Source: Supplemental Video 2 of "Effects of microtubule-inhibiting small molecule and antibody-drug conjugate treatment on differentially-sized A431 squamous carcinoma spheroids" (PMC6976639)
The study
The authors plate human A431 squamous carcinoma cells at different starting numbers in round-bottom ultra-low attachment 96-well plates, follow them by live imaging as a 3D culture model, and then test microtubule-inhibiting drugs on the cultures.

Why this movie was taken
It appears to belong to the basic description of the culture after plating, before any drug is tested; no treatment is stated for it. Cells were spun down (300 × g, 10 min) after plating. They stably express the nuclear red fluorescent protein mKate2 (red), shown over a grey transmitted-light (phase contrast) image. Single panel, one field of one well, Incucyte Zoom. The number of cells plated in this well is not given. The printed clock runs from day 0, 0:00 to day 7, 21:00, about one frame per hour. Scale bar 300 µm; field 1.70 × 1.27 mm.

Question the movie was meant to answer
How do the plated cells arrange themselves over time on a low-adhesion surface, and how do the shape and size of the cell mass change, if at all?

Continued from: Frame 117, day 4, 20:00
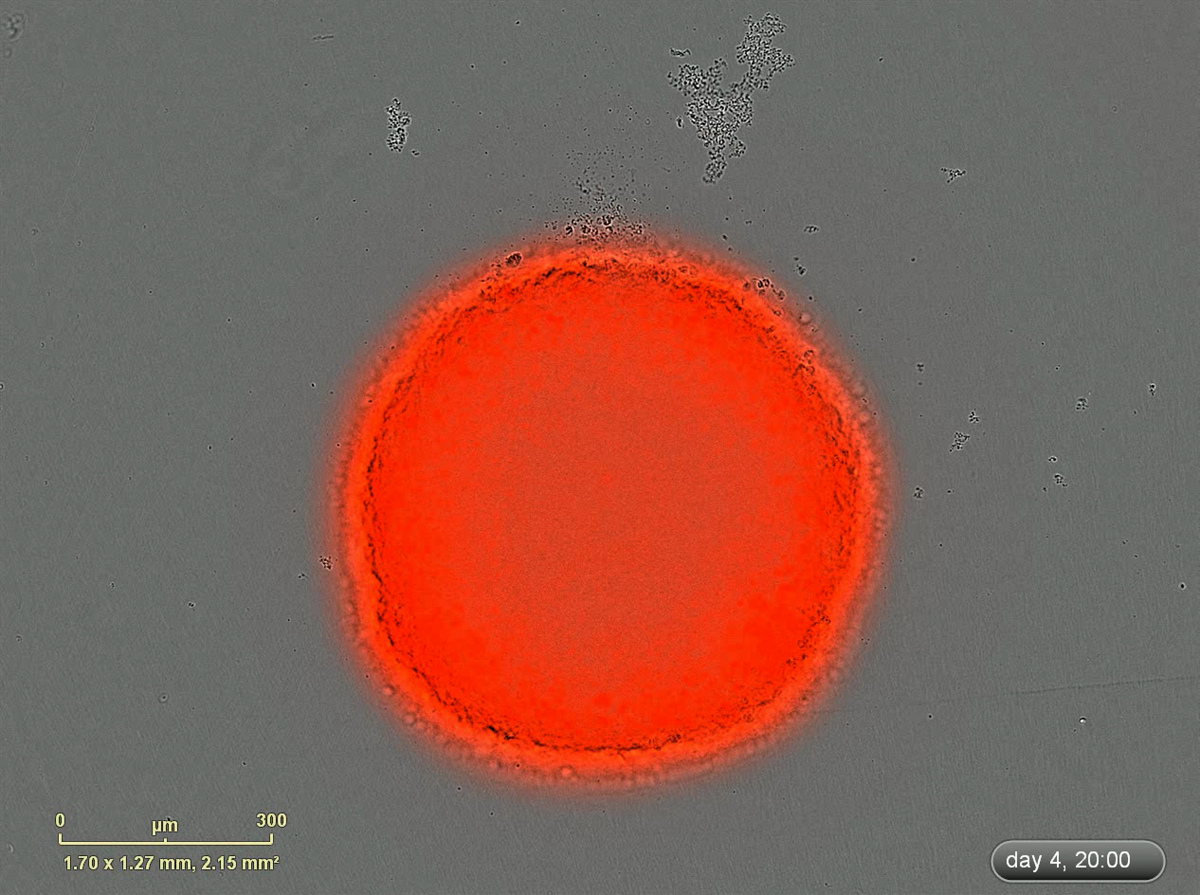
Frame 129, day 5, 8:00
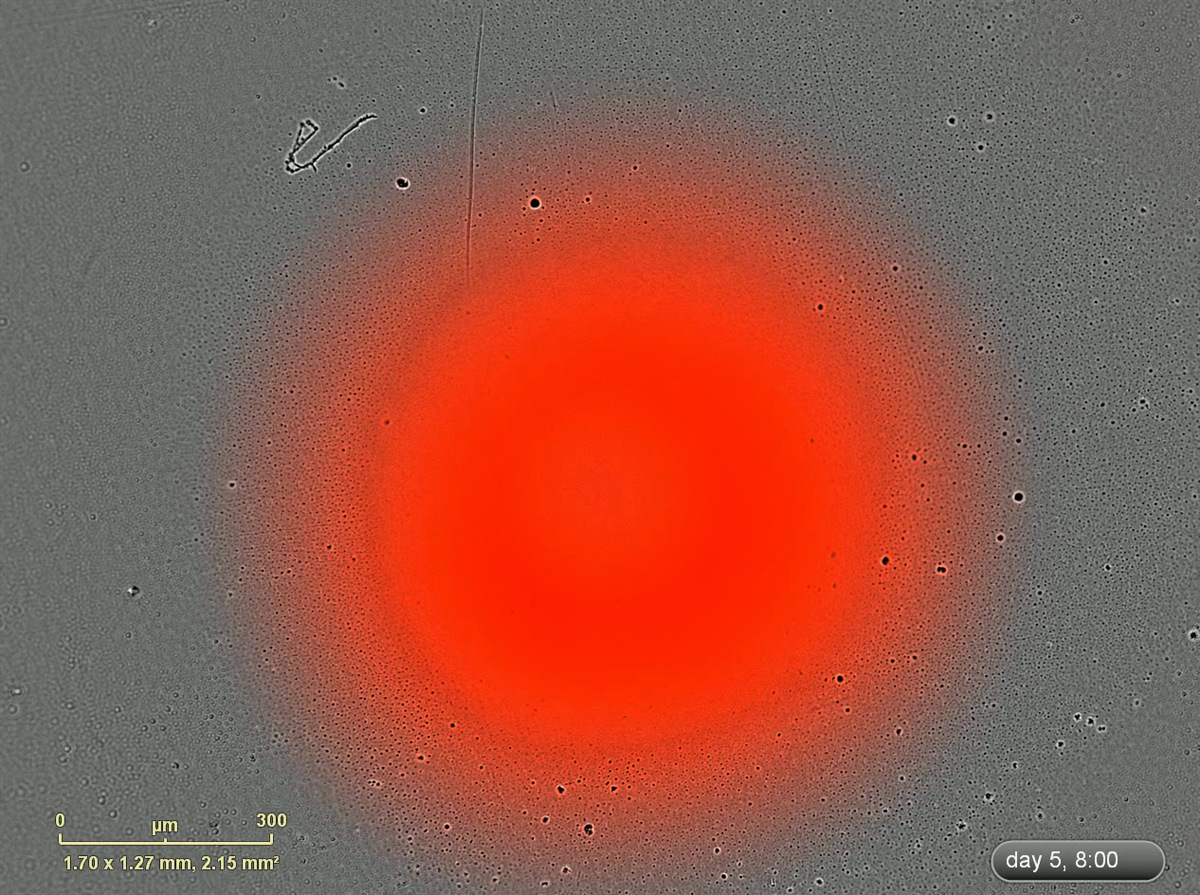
The A431 spheroid is still growing, but very slowly: with its rim sharp at day 4, 22:00 and day 5, 0:00, 4:00 and 6:00, it stays nearly circular and widens from about 0.78 to 0.785-0.79 mm. Division in the outer shell therefore probably outpaces cell loss only slightly, although unseen thickening could hide some growth. The broad glow at day 5, 8:00 is defocus, which also blurs the pale core.

The core keeps a width of roughly 0.4-0.45 mm, but its mKate2 signal continues to fall while the shell stays bright. A boundary that holds its place while the inside fades fits a supply limit set by consumption in the shell, with the cells beyond it gradually losing reporter. It cannot tell starved living cells from dead ones, and reporter protein that persists in living cells could make the fading lag behind the starvation.

The brighter shell sector and the outline swing back together by a few degrees after about day 5, 3:00, so the spheroid can still turn slightly where it sits. The rim stays rough with small bodies, but there is no obvious shedding and the nearby debris does not accumulate.

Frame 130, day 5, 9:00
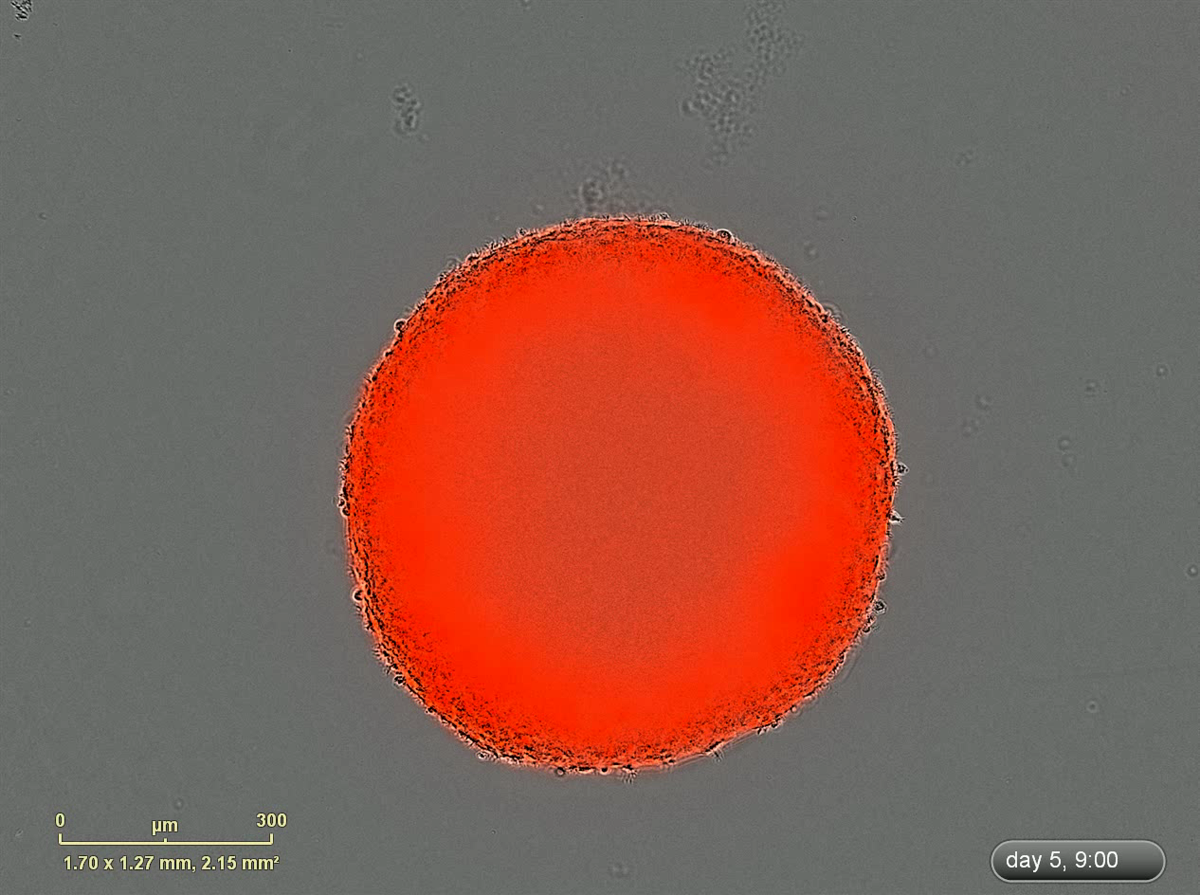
The A431 spheroid did not visibly change in this hour. The return of a sharp rim, still nearly circular and about 0.79 mm across, confirms that the broad glow at day 5, 8:00 was defocus, not cells spreading or dispersing. Cohesion therefore remains intact, and the width fits the slow growth seen earlier, with division in the shell just ahead of loss, though height is unseen.

The inner cells again show weak mKate2 signal, in a core about 0.4-0.5 mm wide with a gradual edge, inside a bright shell. A graded boundary is what falling oxygen and nutrient supply would probably produce, with reporter output declining over several cell layers, but blur from tissue above and below the focal plane would soften even an abrupt edge. Starved and dead cells still cannot be told apart.

A few small round bodies stay attached at the rim, and the debris beside it lacks mKate2, so there is no sign of a burst of shedding.

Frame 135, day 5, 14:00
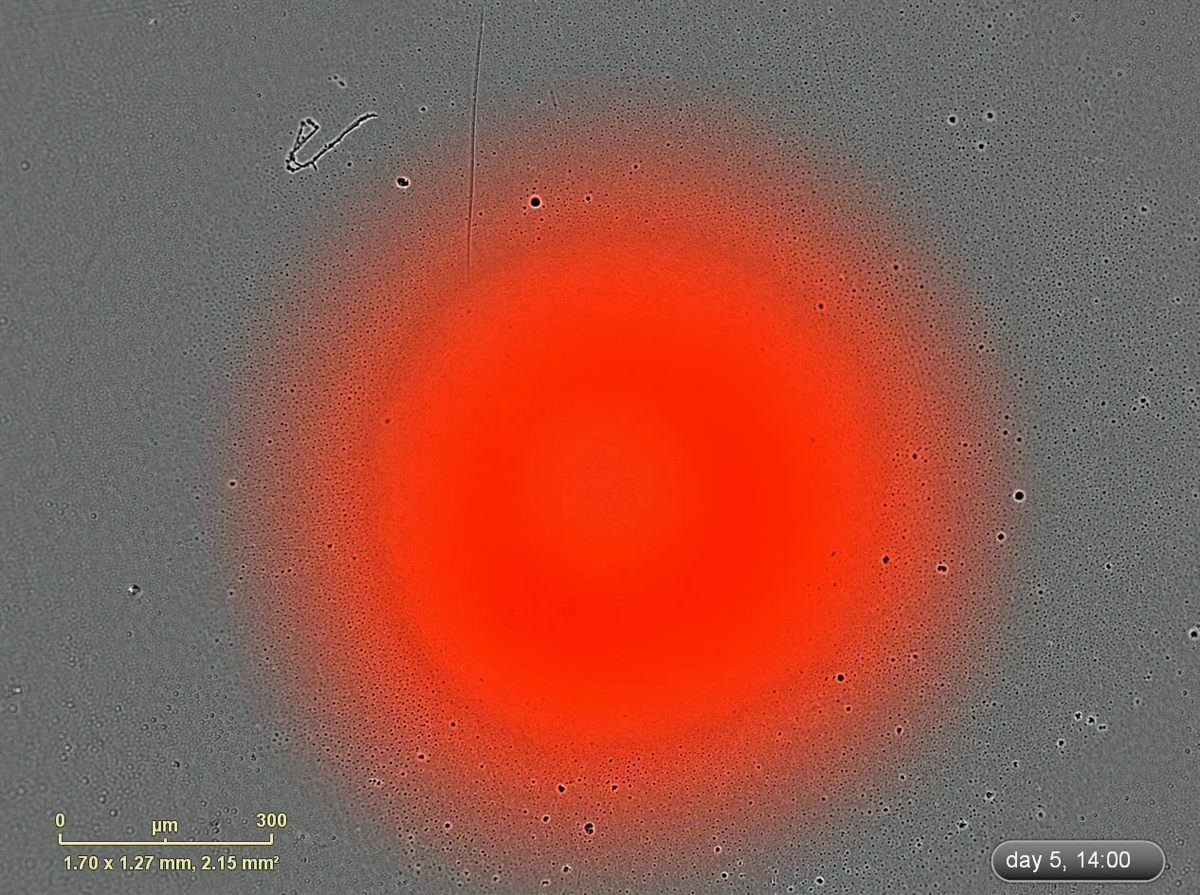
The A431 spheroid keeps its size and layering but swivels slightly. From day 5, 9:00 to 13:00 it stays nearly circular at about 0.79 mm across, with the same pale core and bright mKate2 shell. Five hours is short against tumour-cell division, so this adds little about division against loss, but it does show that cohesion holds. Between about 10:00 and 12:00 the outline and the brighter shell sector shift together by roughly 10°, as a body turning on the floor would. The wide glow at 14:00 is extreme defocus, with fine droplets and scratches, probably on the plate, in focus instead; they are not shed cells.

The surface looks less static than the tissue beneath. Small round bodies on one side of the rim change in number and arrangement from hour to hour, with a small cluster at 10:00 and a blurred body just outside the rim at 13:00. The turn alone would carry rim cells some 70 µm, so part of this is the whole body moving. The rest are probably loosely held cells or fragments, perhaps dying, that shift or occasionally detach. Hourly sampling cannot track any one of them, and the nearby debris does not visibly grow, so any loss appears minor.

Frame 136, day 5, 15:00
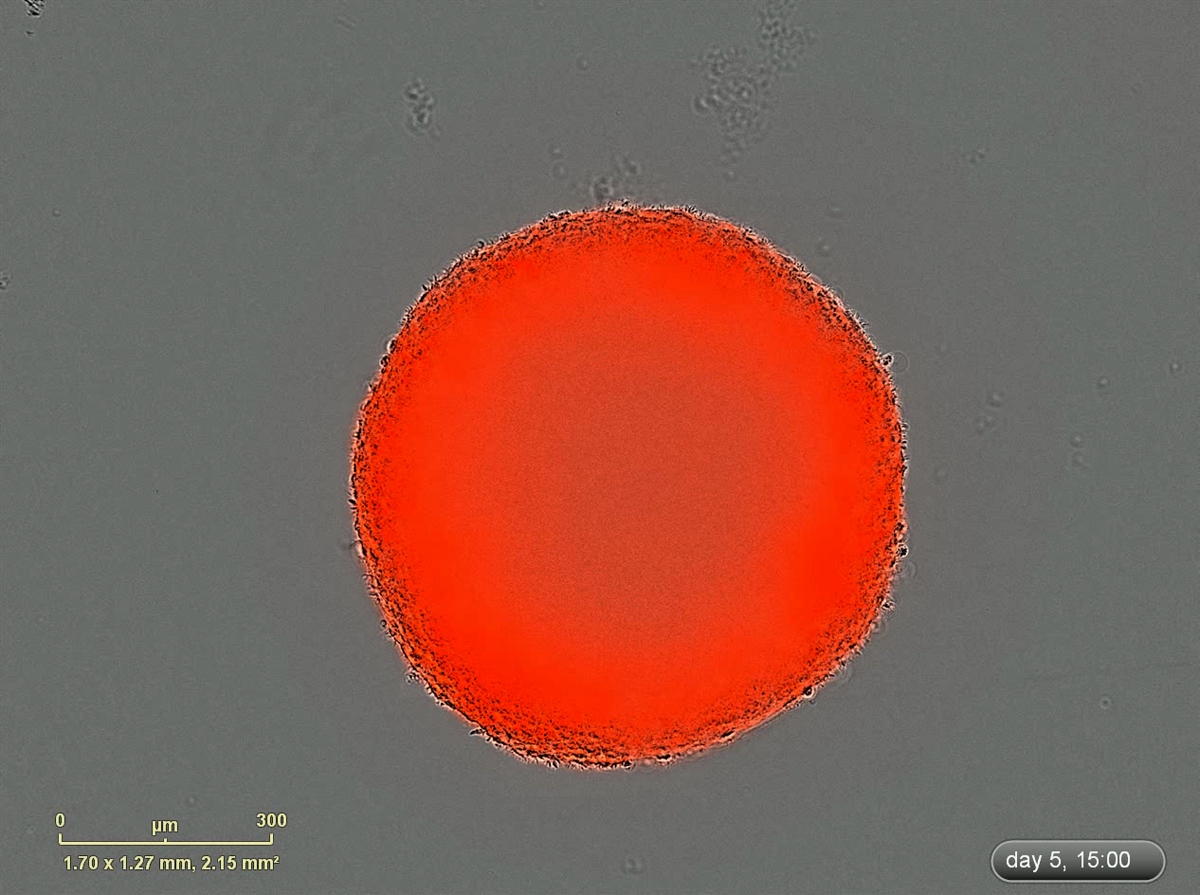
The A431 spheroid did not visibly change in this hour. Its cells still form one cohesive, nearly circular body about 0.78-0.79 mm across, within measurement error of day 5, 13:00, so the sharp rim confirms that the wide glow at 14:00 was defocus, not cells dispersing. One hour says nothing new about division against loss.

The inner cells again show weak mKate2 signal, in a core about 0.4-0.45 mm wide with a gradual edge; at 14:00 blurred light from the shell had filled it in. The core lies slightly off-centre, leaving the bright shell thinner on one side. Uneven tissue thickness or supply could cause this, as could a slight tilt of the spheroid. Starved and dead inner cells remain indistinguishable.

Small bodies still stud the rim, but few lie free beside it and the unlabelled debris shows no obvious build-up, so there is no sign of substantial shedding.

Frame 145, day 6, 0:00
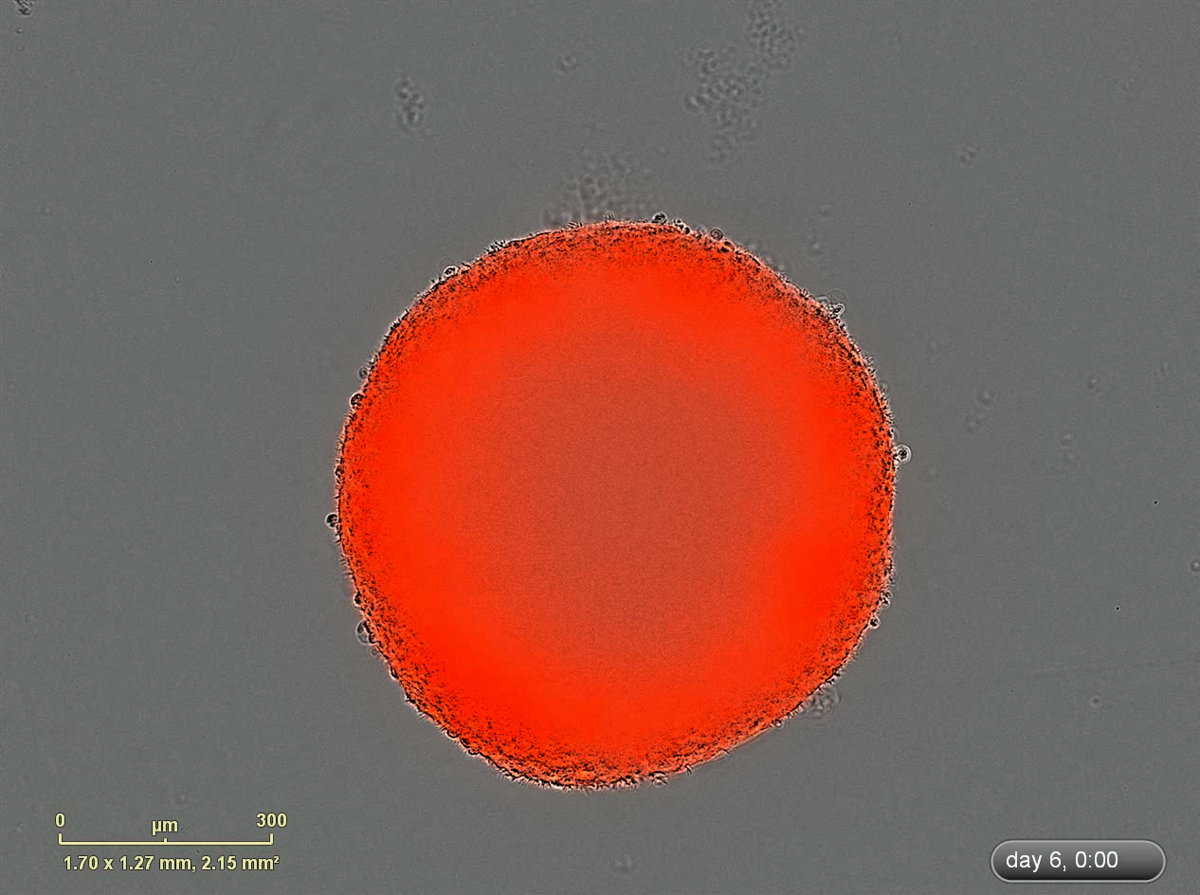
The A431 spheroid holds its size and layering over these nine hours, but its surface seems to be losing more material. It stays near-circular at about 0.79-0.80 mm, so division and loss probably remain close to balance. The pale core, about 0.45 mm wide, and the brighter sector of the mKate2 shell keep their places.

More cell-sized round bodies now bulge from the rim, and a granular clump, present from about 16:00, persists against it. Debris without clear mKate2 signal also shows more plainly on the opposite side. The spheroid slid roughly 20 µm away from that debris, so some may simply have been uncovered; the clump cannot be explained that way. Dying or weakly attached surface cells are the likeliest source, making my earlier impression of negligible shedding less secure.

With focus nearer the floor at 22:00, separate mKate2 spots, probably nuclei, resolve across the lower face, becoming faint towards the centre. Labelled cells thus probably extend beneath the spheroid's edge and partly under its core.

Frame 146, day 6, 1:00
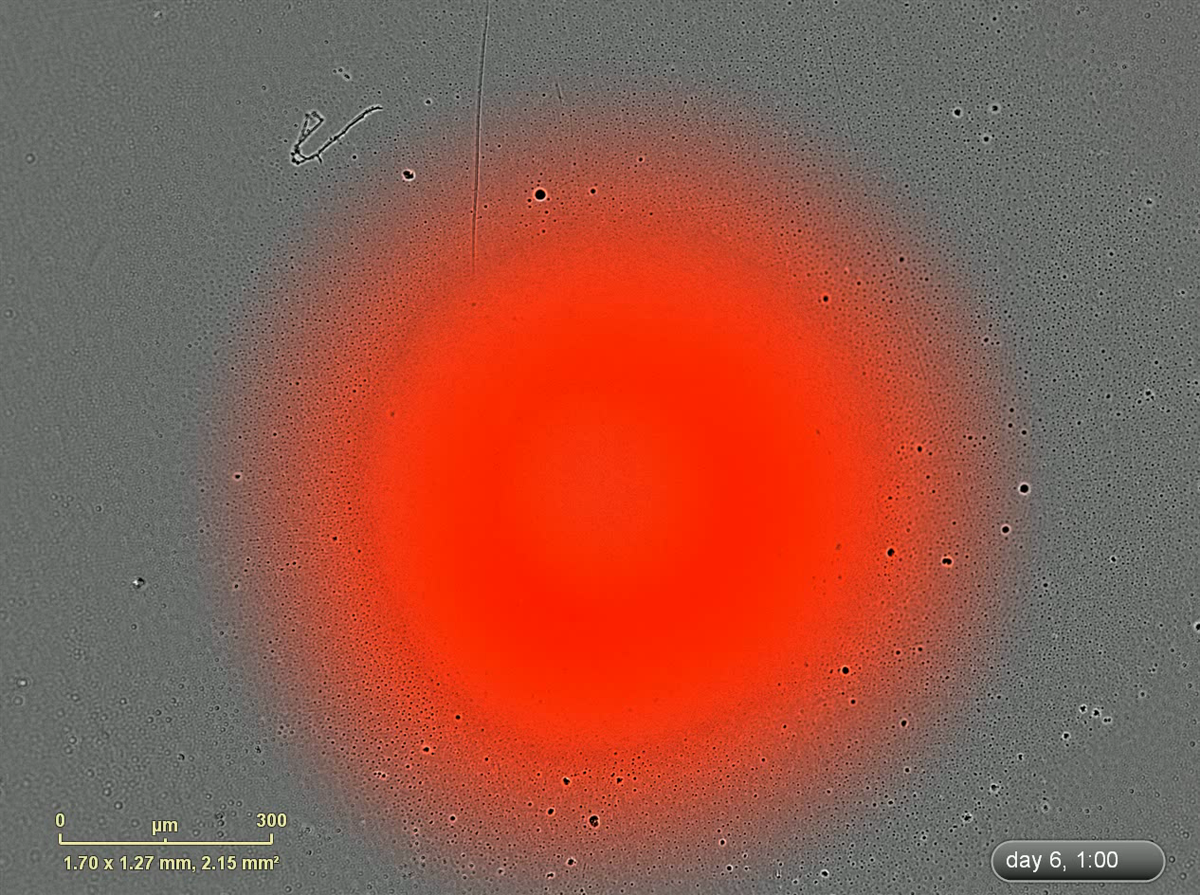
The A431 spheroid shows no biological change that can be read over this hour. Its mKate2 signal now spreads into a smooth, nearly symmetrical halo about 1.1-1.2 mm wide, but this is the same extreme defocus seen at day 5, 14:00, with droplets and scratches, probably on the plate, sharp instead. Cells leaving a cohesive tissue would probably leave separate nuclei or a ragged edge, and neither appears.

The inner cells still give slightly less signal: a small, faint pale patch remains near the middle, even though blurred light from the shell fills most of the core. That fits a persistent reporter-poor interior, but its apparent shrinkage cannot be taken as recovery of starved cells.

The rim, its bulging bodies and the granular clump are all out of focus, so this frame neither supports nor weakens the suspected increase in surface loss. The droplets should not be counted as shed cells.

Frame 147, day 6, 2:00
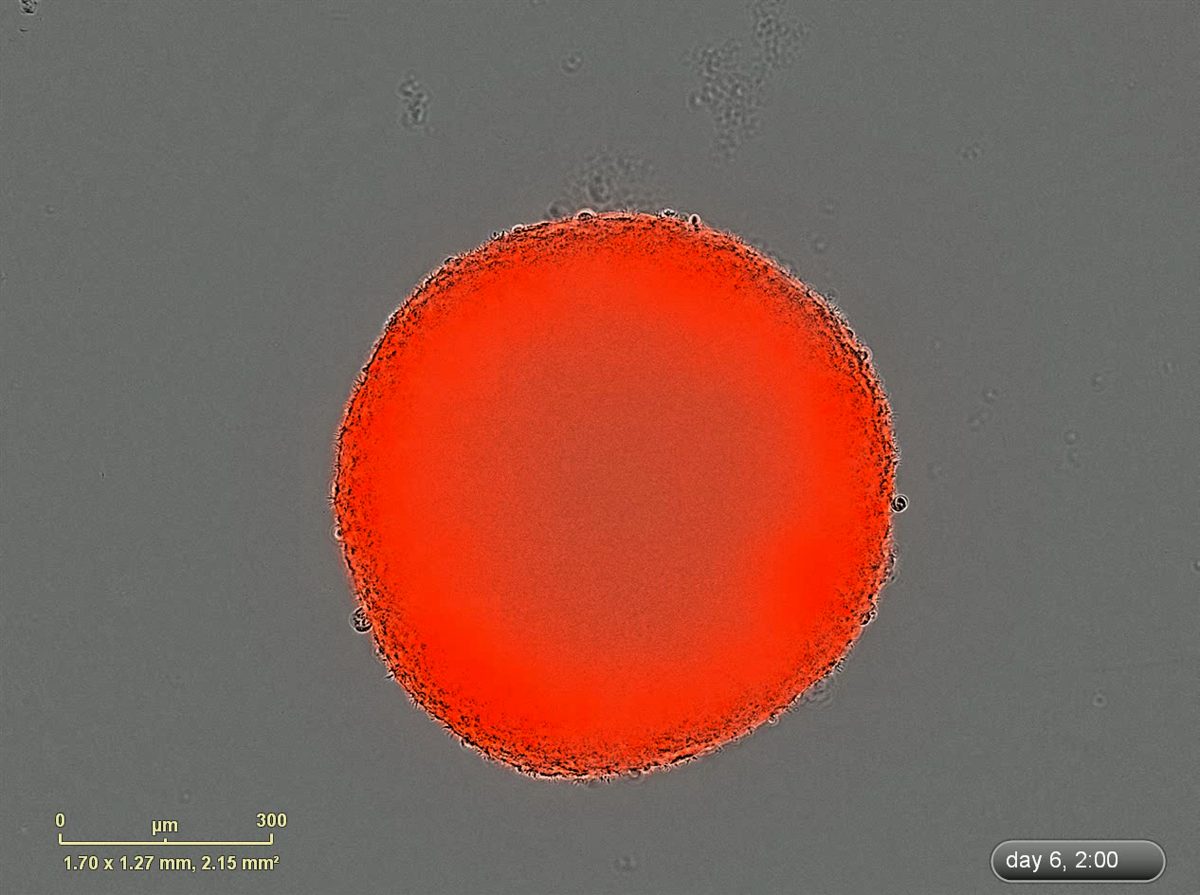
The A431 spheroid did not visibly change in this hour. Its sharp, nearly circular rim is back at about 0.80 mm across, so the wide glow at day 6, 1:00 was defocus and the tissue is still cohesive. That width matches day 6, 0:00, and one hour says nothing new about division against loss.

The reporter-poor core is again about 0.45 mm wide, with a gradual edge and slightly off-centre, so inner cells had not recovered mKate2 when the pale patch looked small. Starved and dead cells remain indistinguishable.

A few round bodies, some about 20 µm and so cell-sized, still cling to the rim. The clearest show little or no mKate2, which would fit dying cells that have lost nuclear reporter, though weak signal could go undisplayed. Unlabelled granular material beside the spheroid is blurred while the rim is sharp, so it probably lies lower, on the well floor. Some surface loss remains plausible, but no body is seen detaching.

